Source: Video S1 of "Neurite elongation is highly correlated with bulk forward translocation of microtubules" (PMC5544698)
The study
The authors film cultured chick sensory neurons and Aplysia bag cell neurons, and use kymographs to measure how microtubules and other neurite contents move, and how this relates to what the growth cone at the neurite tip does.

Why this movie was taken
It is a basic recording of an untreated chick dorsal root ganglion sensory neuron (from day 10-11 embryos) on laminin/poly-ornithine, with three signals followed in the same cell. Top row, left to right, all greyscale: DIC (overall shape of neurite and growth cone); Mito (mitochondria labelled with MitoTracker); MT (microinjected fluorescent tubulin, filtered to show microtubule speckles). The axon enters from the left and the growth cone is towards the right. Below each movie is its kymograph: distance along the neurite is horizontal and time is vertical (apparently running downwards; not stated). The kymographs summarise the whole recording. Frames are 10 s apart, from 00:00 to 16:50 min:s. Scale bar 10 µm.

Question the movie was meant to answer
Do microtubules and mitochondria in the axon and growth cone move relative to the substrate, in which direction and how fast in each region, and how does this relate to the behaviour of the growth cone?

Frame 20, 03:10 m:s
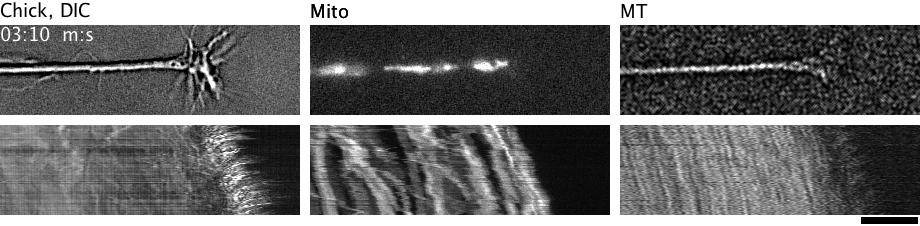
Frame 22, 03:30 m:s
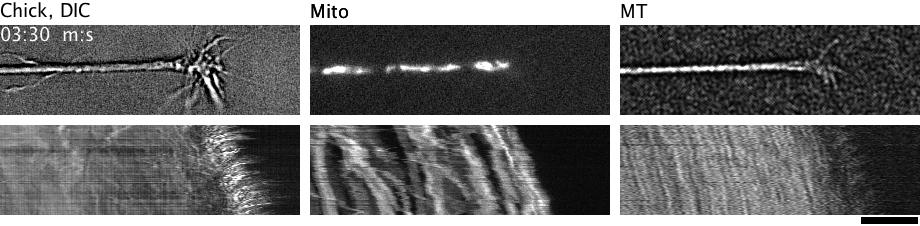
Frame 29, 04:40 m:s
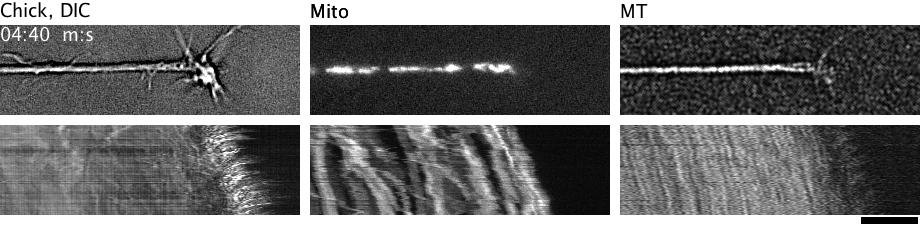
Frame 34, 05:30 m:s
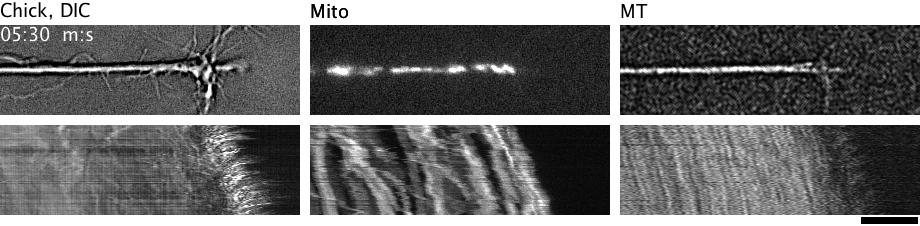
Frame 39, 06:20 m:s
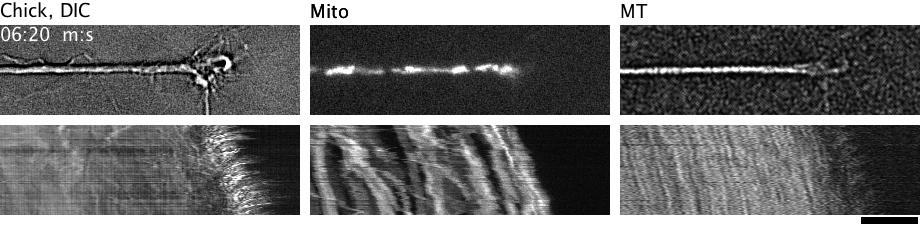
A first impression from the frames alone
The front mitochondrion folds into a zigzag after the local collapse, as if the neck were briefly compressed. Seen: in close-up, the front mitochondrial body turns from a fairly compact body (03:50) into a clear wavy or zigzag form between 04:40 and 05:40, with bends about 2 µm apart, then smooths out by about 07:40. The notes record that the growth cone flank collapsed at 04:20-04:30, that this mitochondrion stalled by 05:30 and that the axonal lattice nearly paused around 05:00. The buckled shape itself was not discussed. Inference: mitochondria are flexible filaments, so if the framework behind pushes or drifts forward while the collapsed growth cone resists, an organelle coupled at both ends should buckle. Its later straightening would then mark the return of forward pull. A similar arch appears in its front end at 00:20-01:20. This would make mitochondrial shape a cheap strain gauge. Motor pulling in opposite directions, winding around splayed microtubules, or better focus revealing an existing shape could also explain it.

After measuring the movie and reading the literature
Wavy front mitochondrion predates the growth cone collapse
In the one nerve fibre filmed, the wavy shape of the front mitochondrion is real, but a matching bend was already there in the first frames and moved forward with the fibre's contents, so the movie does not show that a collapse of the growth cone buckled it.

The tests that could settle this cannot be run here. Cause needs many axons, and imposed pulling or collapse; there is one cell, and the only other movie with mitochondria is too coarse. The shortening that buckling predicts is about one pixel, so length can neither support nor refute it.

The first reader saw the leading mitochondrion at the neck of a chick sensory growth cone turn zigzag at 04:40-05:40 and proposed that the neck was compressed after part of the growth cone collapsed. The zigzag is real: in frames 27-39 the centreline deviates by 0.142 µm, against 0.046 µm once smooth.

What fails is the timing. The body is as wavy in frames 1-13 and 20-23. Its trough lies within 2 px of one line, advancing at 25-28 µm/h, in 41-44 of the first 46 frames; random positions in the same window reach at most 29. Mean shapes before and after the collapse correlate 0.95 when aligned at that speed. So in this one organelle a matching bend existed before the collapse and moved forward with the surrounding material. The match is weaker through frames 14-19 (0.48), so the bend may partly have flattened and re-formed. The apparent onset also follows a blurred frame, and artificial blur of 2.5-3 px reproduces the dip. The rear of the cluster also pulls clear of the bend at that time.

The notes were right that the axonal microtubule speckles nearly paused, around frames 28-32. But of two pauses only one accompanies a zigzag, and the waviest frames, 1-10, come while speckles advance at 15-21 µm/h. During 33-47 the mitochondrion behind closed in on the tip while the front body smoothed, the reverse of compression bending it.

Some results lean the other way. Trough-crest spacing fell from 1.93 to 1.40 µm during the episode, and in 27-39 the rear gap moved slightly faster than the tip. Modest sharpening of an existing bend by compression remains possible (about 10%).

The best reading (65%) is an already bent docked mitochondrion, or two overlapping ones, riding forward and flattening. What bent it is untested; microtubule geometry or motor forces are inference.

The paper uses mitochondria as motion markers; the passages and panels read contain no shape analysis, and Figure 1's stills fall outside the interval. Snake-like mitochondria shaped by the cytoskeleton are described in Xenopus melanocytes (PMC10008531). What remains new is one ordinary example in a growth cone neck.

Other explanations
1. Compressive buckling after the collapse, about 12%. FOR: the lattice nearly paused (about 1-7 µm/h around frames 28-32); trough-crest spacing shrank from 1.93 µm (27-29) to 1.40 (33-39), rho -0.65 with time, n 13 autocorrelated frames; in 27-39 the gap behind moved slightly faster than the tip (30.2 versus 27.2 µm/h). AGAINST: the bend precedes the pause by over 4 min; waviness is 0.163 in frames 1-10 while the lattice advances at 15-21 µm/h; of 2 lattice pauses only 1 has a zigzag (0.137 versus 0.047 in frames 75-81, though by then the bend is already lost); spacing was already 1.40 in frames 1-13; in 33-47 the gap closed on the tip (29.6 versus 18.2 µm/h) while the body smoothed, the reverse of the prediction. In 24-33 the tip outran the gap (29.8 versus 23.0). No test here rules out a modest sharpening of an existing bend.
2. Motor forces or winding round splayed microtubules, about 15%. FOR: the bend sits near the neck. No microtubule path is resolved there; untested.
3. Focus or overlap alone, about 8%. FOR: sharpness rises with waviness (rho 0.48, possibly circular). AGAINST: sharp later frames stay smooth.

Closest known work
PMC10008531 (passages opened) is nearest: in Xenopus melanocytes mitochondria are classed rod-, smile- or snake-like and their curvature depends on microtubules, actin and vimentin. Same: bent mitochondria read as mechanically coupled to the cytoskeleton. Differs: not a growing neurite. Left as new: only one bent docked mitochondrion carried through a chick growth cone neck; no new principle.
PMC3823856 (passages opened): docked mitochondria mark the advancing meshwork; no buckling passage found.
PMC6751374 (passages opened): mitochondrial position versus advancing or pausing growth cones.
PMC11697242 (abstract only): microtubules bend and buckle in fibroblasts.

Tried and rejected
Length as a refutation of buckling was dropped: going from contour ratio about 1.01 to 1.045 over 4.4 µm predicts only about 0.16 µm (1 px) of shortening, which these measurements cannot resolve. My earlier claim that the organelle lengthened is withdrawn.
Waviness versus lattice speed: rho -0.23 (p 0.09, up to frame 60), +0.13 over all frames; no consistent lag. Waviness versus growth cone area: rho +0.47 up to frame 60, opposite to collapse causing waviness, but both decline with time. Within 27-39, waviness height did not follow spacing (rho -0.09), constriction-tip length (0.47, p 0.11) or body length (0.26).
The constrained trough tracker has a built-in forward drift; replaced by line fits with a null. The axonal noise estimate's 95th percentile (1.086) is spoiled by gaps. No near-duplicate frames.

